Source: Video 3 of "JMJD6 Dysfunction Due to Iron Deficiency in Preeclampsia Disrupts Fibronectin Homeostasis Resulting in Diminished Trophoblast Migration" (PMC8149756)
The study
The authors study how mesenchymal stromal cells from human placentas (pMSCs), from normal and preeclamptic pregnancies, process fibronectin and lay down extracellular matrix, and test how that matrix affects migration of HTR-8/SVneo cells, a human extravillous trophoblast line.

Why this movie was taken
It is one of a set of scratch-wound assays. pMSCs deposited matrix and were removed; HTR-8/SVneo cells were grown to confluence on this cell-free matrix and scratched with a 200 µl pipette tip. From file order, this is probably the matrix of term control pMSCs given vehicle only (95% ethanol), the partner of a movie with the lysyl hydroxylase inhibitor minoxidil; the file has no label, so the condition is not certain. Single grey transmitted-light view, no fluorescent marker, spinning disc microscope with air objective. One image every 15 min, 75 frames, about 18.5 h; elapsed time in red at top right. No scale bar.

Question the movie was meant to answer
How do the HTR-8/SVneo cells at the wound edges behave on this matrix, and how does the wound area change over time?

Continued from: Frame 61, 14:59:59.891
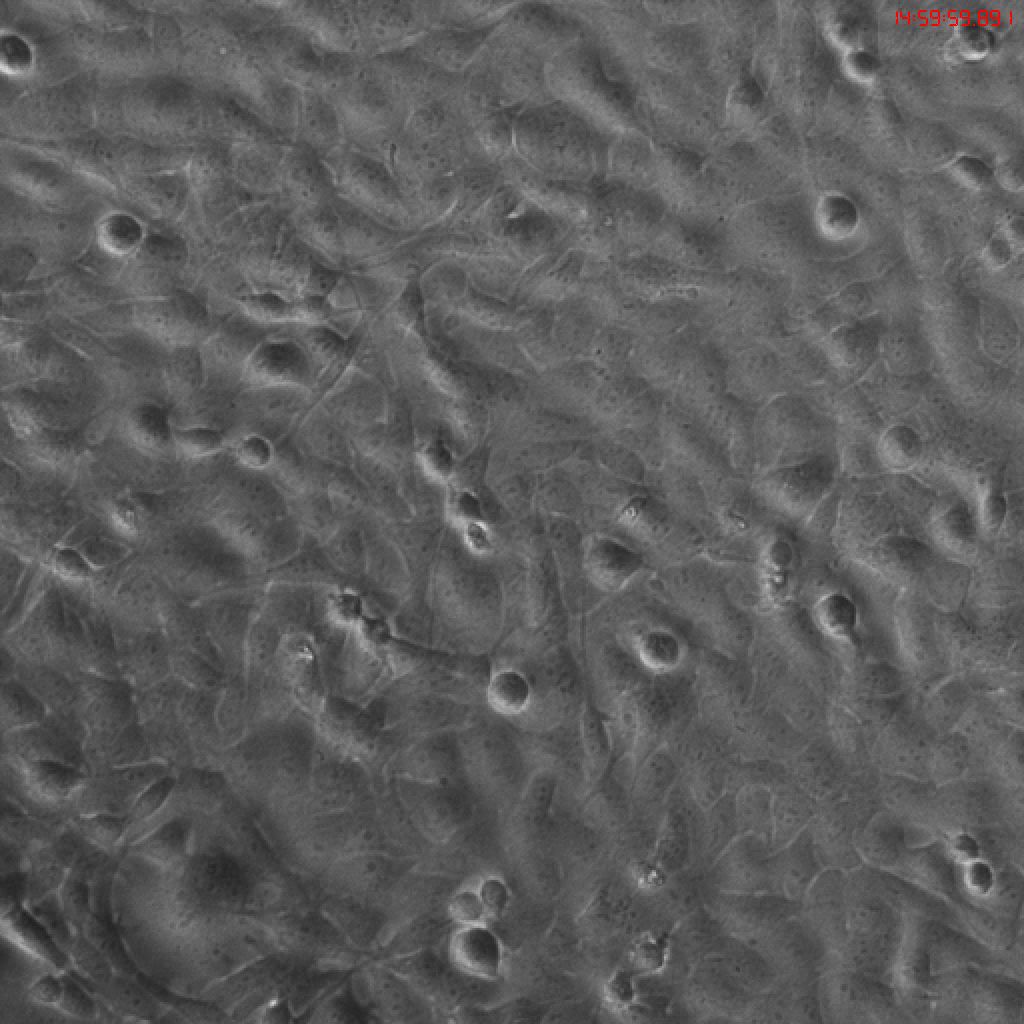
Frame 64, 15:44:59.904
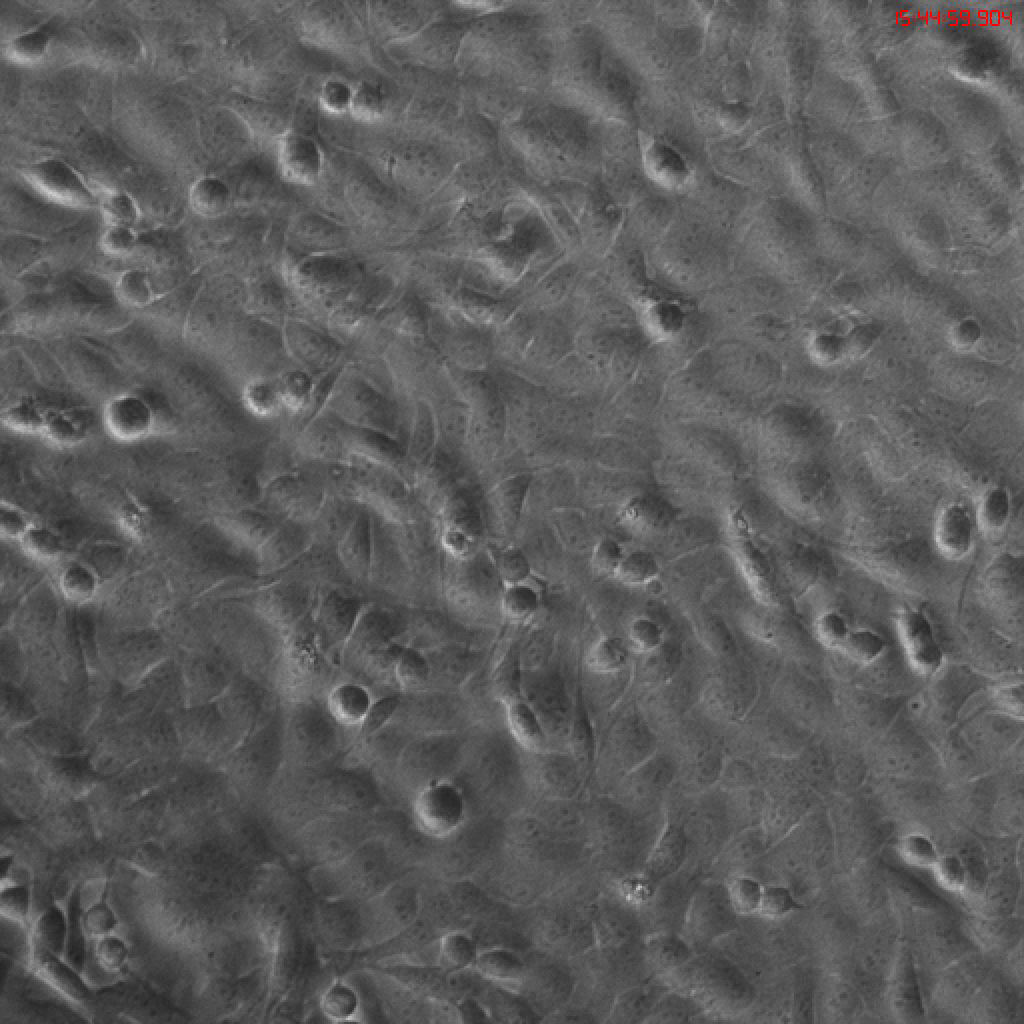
The closed trophoblast sheet is still proliferating strongly, with at least eight rounded cells splitting across it in 45 minutes and no clear gap opening. One flat cell compacted within 15 minutes, was a sphere by 30 and a pair by 45, so the whole rounding programme remains quick despite crowding. Another sphere split in the first 15 minutes, and its daughters were already elongating by 30. A third stayed single for at least 30 minutes before separating, so mitotic timing varies, perhaps through differences in spindle assembly.

A granular, lobed body became an elongated, spread cell, again favouring recovery over apoptosis. Nearer the field edge, one sphere passed through a lobed stage before small round bodies appeared, while another became a granular pair, consistent with cortical blebbing during division. Survival of these last products is still untested.

A large cell has newly rounded, and others are compacting, so mitotic entry continues. Small granular bodies persist, probably dead or dying.

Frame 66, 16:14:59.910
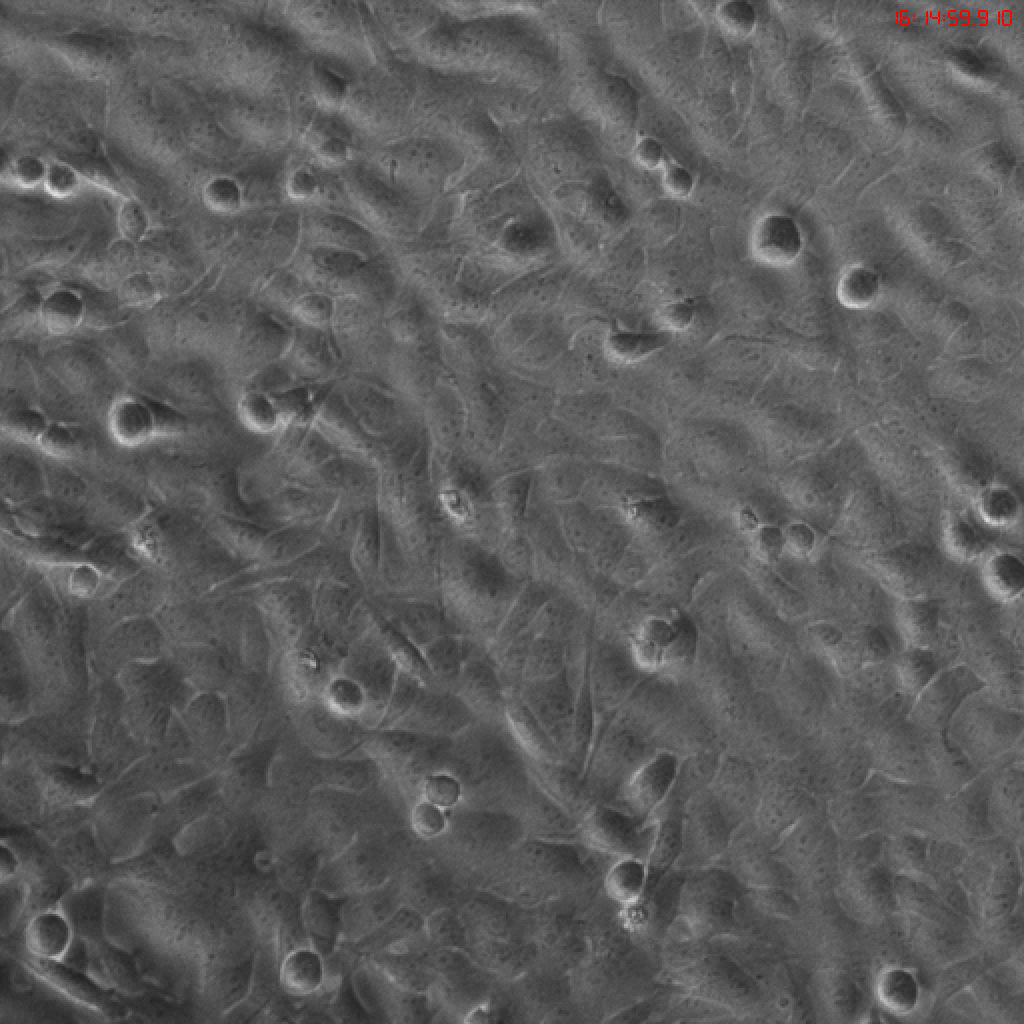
The closed trophoblast sheet keeps up its division wave, and a few spheres lag behind. The large cell that had newly rounded became two similar-sized daughters within 30 minutes, so unusual bulk does not always bring the long rounding and extra bodies seen in the earlier large cell. Near the former wound, a flat cell was a sphere by 15 minutes and a pair by 30, and three already compact or spindle-shaped cells also split. Meanwhile at least three spheres stay single throughout, perhaps through slower spindle assembly or mitotic arrest.

The granular pair at the field edge is now smooth, and another lobed cell has given rise to two spreading bodies, again favouring reversible blebbing over death. Many earlier daughters flatten, so adhesion still recovers quickly. One pair instead draws into a lobed mass whose fate is unclear.

A large flat cell compacts and then rounds, alongside other new spheres, and no clear gap opens. The very flat deep cell is losing exposed area instead: outlines of smaller cells now lie over its upper part and its dark centre is no longer clear, so neighbours are probably spreading across it. Crowding has therefore not visibly stopped mitotic entry, although small granular bodies, probably dying or dead cells, persist.

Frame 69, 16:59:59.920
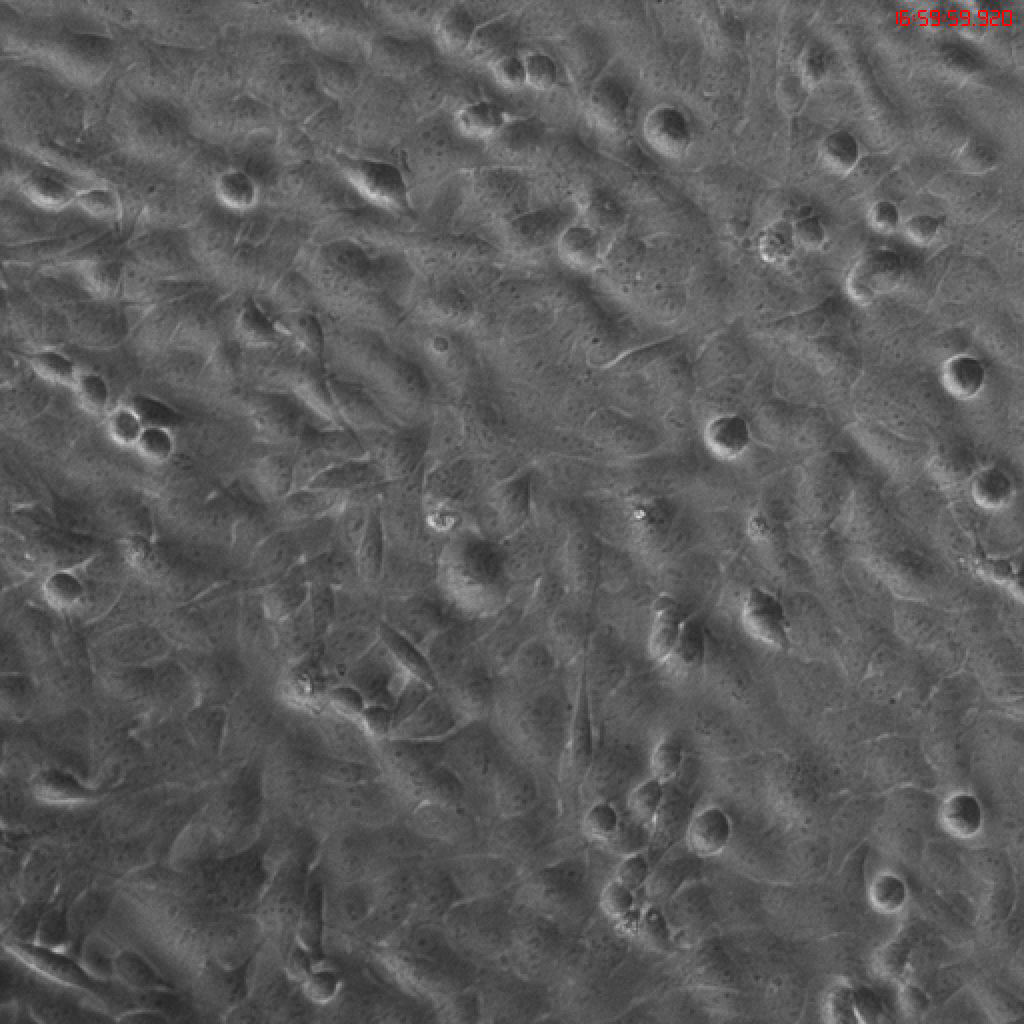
The closed trophoblast sheet stays in its division wave, with cells rounding, splitting and regaining adhesion within 45 minutes and no clear gap opening. One cell was compacting at 15 minutes, paired by 30 and largely flattened by 45, while a nearby cell became a sphere before its pair elongated. Such quick respreading suggests that dividing cells keep enough matrix contact to re-anchor.

Lobed cells again resolve. The mass left uncertain in my last note has become two elongating cells, and another sphere passed through a lobed stage into a clean pair, consistent with cortical blebbing during cytokinesis. A large sphere instead burst into widespread blebs within 15 minutes and now appears as a granular body beside a smoother one, so death or a delayed, uneven division remain possible.

One lagging sphere is still single, perhaps arrested. Near the former wound, a broad cell thickens slowly without rounding fully. Several new spheres show that mitotic entry continues, while the older granular bodies persist.

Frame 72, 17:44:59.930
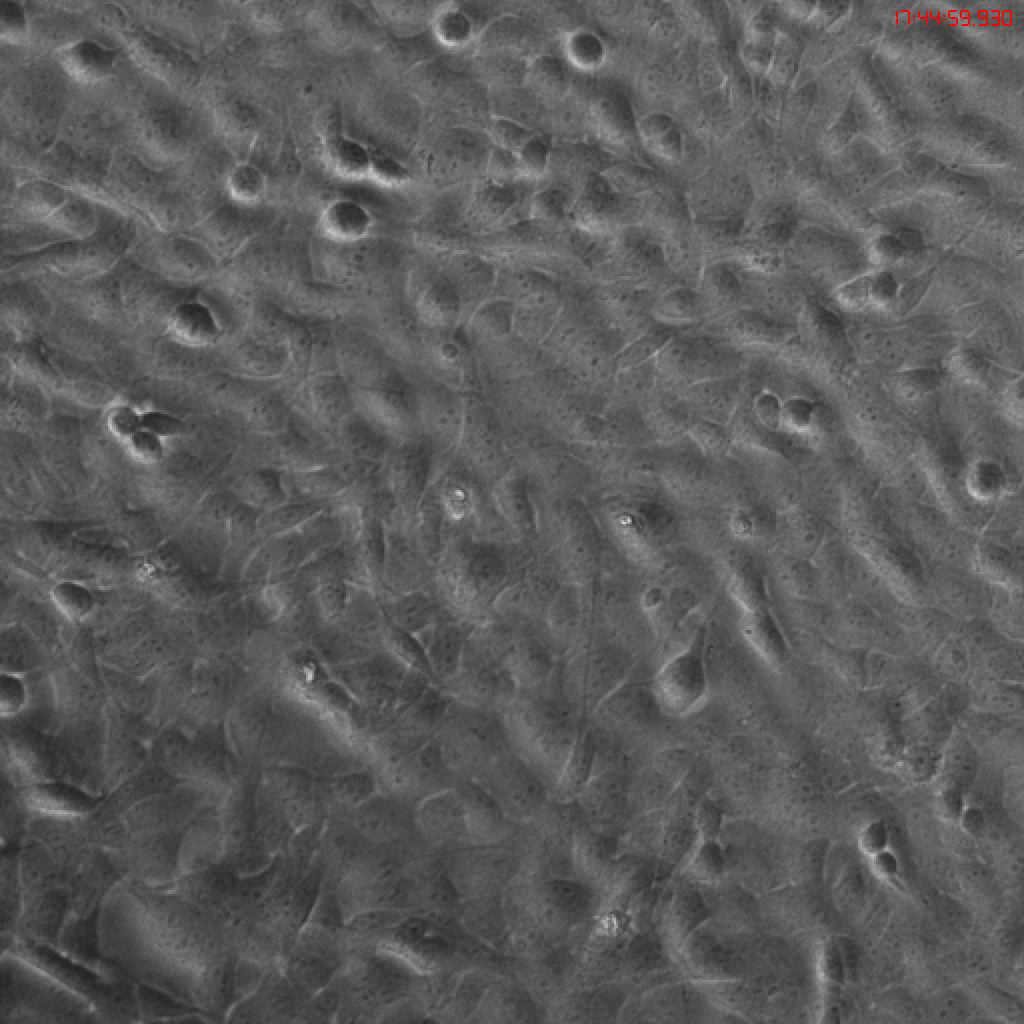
The closed trophoblast sheet is still dividing, but some large cells may be splitting abnormally. One large sphere stayed round for another 15 minutes, then became three touching round bodies of similar size; by 45 minutes, they were mostly flattened. A tripolar spindle, perhaps in a polyploid cell, could explain this, though a neighbour or blebs remain possible. Another sphere gave an unequal cluster of about three, later reduced to two visible round bodies; the third could have flattened or fused back. A further trio is less convincing, because its tapered third member already flanked the sphere before it split into two.

The ordinary programme stays fast: an angular cell was a sphere by 15 minutes, splitting by 30 and a spreading pair by 45. The sphere that burst into blebs left loose granules, but smooth bodies beside them flattened within 30 minutes, so outright death now looks less likely.

The broad cell near the former wound relaxed without visible division, suggesting reversible contraction. Three spheres remain single; one has now been round for about two hours, far longer than the usual 15 to 45 minutes, so mitotic arrest is likely there. New cells round up and no clear gap opens.

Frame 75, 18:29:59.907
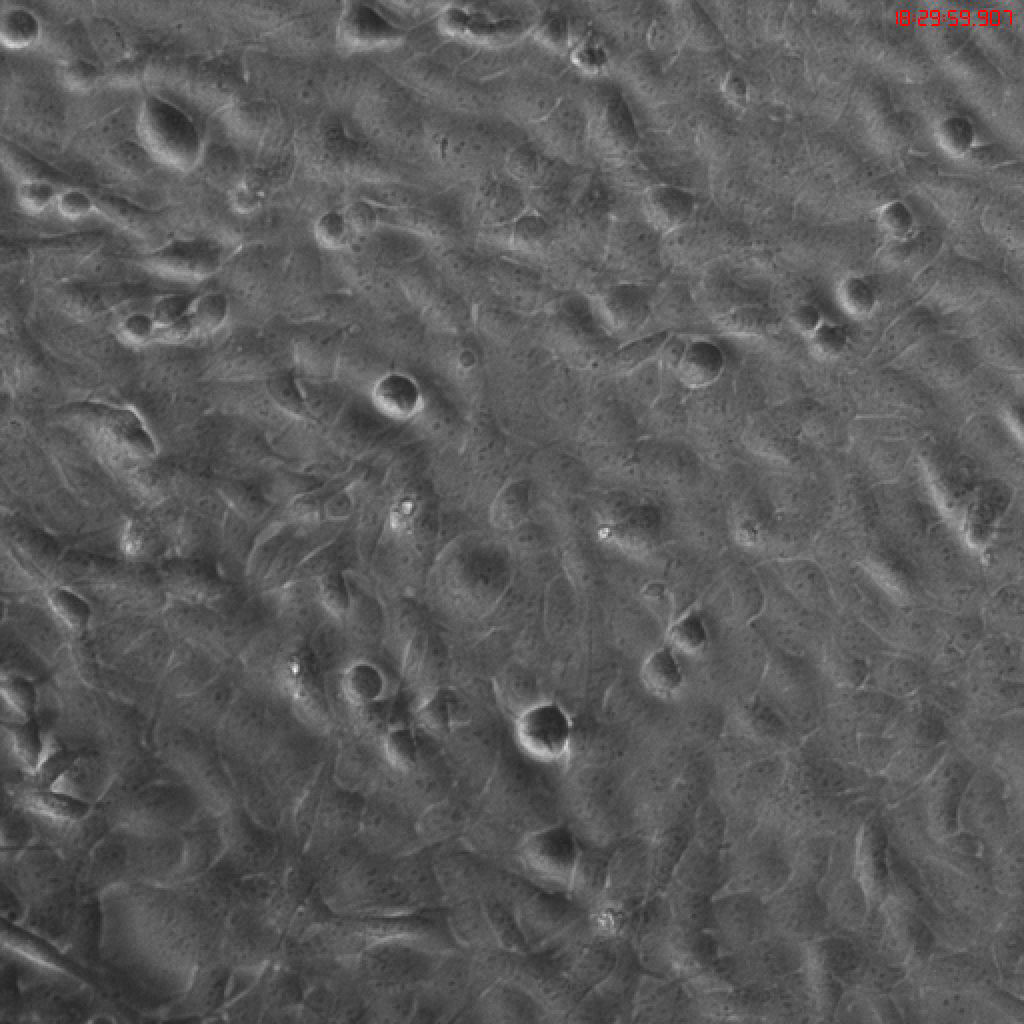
The closed trophoblast sheet ends the movie still dividing and rearranging, with no clear gap reopening. The tapered cell near the former wound rounded within 15 minutes and now forms two separated daughters. Another flat cell was a sphere by 15 minutes, a pair by 30 and spreading by 45, so crowding still has not visibly slowed this programme. At least three cells have newly become spheres.

Of the spheres still single in my last note, one divided into a pair within 30 minutes, so it was only slow. The sphere that had been round for more than two hours shrank and then became a granular remnant without respreading, which favours death after a prolonged mitotic arrest, although similar cells recovered. A second sphere also shrank abruptly and is now lobed, with its fate open. Another became two larger bodies flanking a smaller one, all partly flattened 15 minutes later. The middle body could be a third daughter or a cytoplasmic bleb.

Only a small smooth area of the very flat deep cell still shows, as neighbours have spread over most of its place. Overall, migration and spreading closed the wound in about eight hours, before division came to dominate. One movie cannot show how much the pMSC matrix set that pace.

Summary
HTR-8/SVneo trophoblasts close a scratch by crawling as connected sheets. Integrin-anchored, actin-driven protrusion and myosin traction presumably power this, though no marker shows them. From 0 h both margins faced an empty gap. They narrowed it by roughly a third by 2.5 h and met at an upper bridge by about 5 h, leaving an oval and a smaller opening beyond the bridge. Narrow processes and fan-shaped extensions advanced from both sides, reducing the wound to small patches by 7.25 h and giving near-continuous cover by about 8.25 h. A refractile body behind one margin was carried forward by more than a quarter of the field's width by 7.25 h, so the sheet itself moved and not only its edge.

Cells divided from early on, rounding, splitting and often flattening within an hour, but migration and spreading made most of the early ground. After closure, net advance stopped, and division with local rearrangement dominated until 18.5 h. Rounded cells became much more common from about 12.5 h, and no clear gap reopened. Neighbours presumably kept their grip while others rounded. A few granular bodies never respread and are probably dead or dying cells; one can be followed from the start to the end.

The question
The movie answers the behavioural question clearly for this one field. Edge cells advanced from both sides without a long initial stall, the front became uneven, and some edge cells paused to divide. Wound area, estimated from the loss of smooth background, was about 55 to 58% of the field at 0 h, 37 to 40% at 2.5 h, half its starting value by about 3.5 to 4 h, 15 to 17% at 5 h, 3 to 5% at 6.5 h and about 1% or less at 7.25 h. The decline was nearly steady; thin lamellae blur the last few per cent. Whether the pMSC matrix set the pace is not answered, because the matrix is invisible and the condition uncertain. In Video 4 of the same set, possibly the minoxidil partner, a wound of similar starting area still covered about 32% of the field at 5 h and kept a small opening at 14 h. That fits slower closure on a different matrix, but its condition is unconfirmed and these are single fields without replicates.

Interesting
1. Mitosis stayed frequent after closure, and rounded cells rose at least twofold between about 8 to 11 h and 15 to 17 h by a rough count, although the field was already covered. Crowding therefore did not visibly stop the cycle. This could reflect weak contact inhibition in an immortalised line, a matrix effect, partial synchrony, longer rounding or simply more cells. I am confident of continued division, but not of a higher rate per cell. FUCCI or EdU, with counts per cell on different matrices and in unwounded sheets, would test it.

2. Some large spheres gave three rounded bodies, as at 14.25 and 17.5 h. Multipolar mitosis in polyploid cells is possible; confidence is low to moderate, because blebs or neighbours could mimic a third daughter, and in one trio the third member was already there. Live chromatin and centrosome labels, followed by daughter tracking, would decide.

3. Prolonged rounding had different outcomes. One sphere broke up after almost 5 h and left a granular mass, and another, round for more than 2 h, became a granular remnant at about 18.25 h. A third, round from 12 to 13.75 h, blebbed and then spread, and the upper-bridge cell also blebbed at 10.25 h before spreading cells appeared. Blebbing alone therefore does not mark death. In drug-arrested cells, death and exit from mitosis are competing fates (PMC3006339), and something similar may happen here. Confidence is moderate, because neighbours could cover a lost cell. Chromatin and membrane labels with a caspase-3/7 reporter and faster imaging would separate these outcomes.

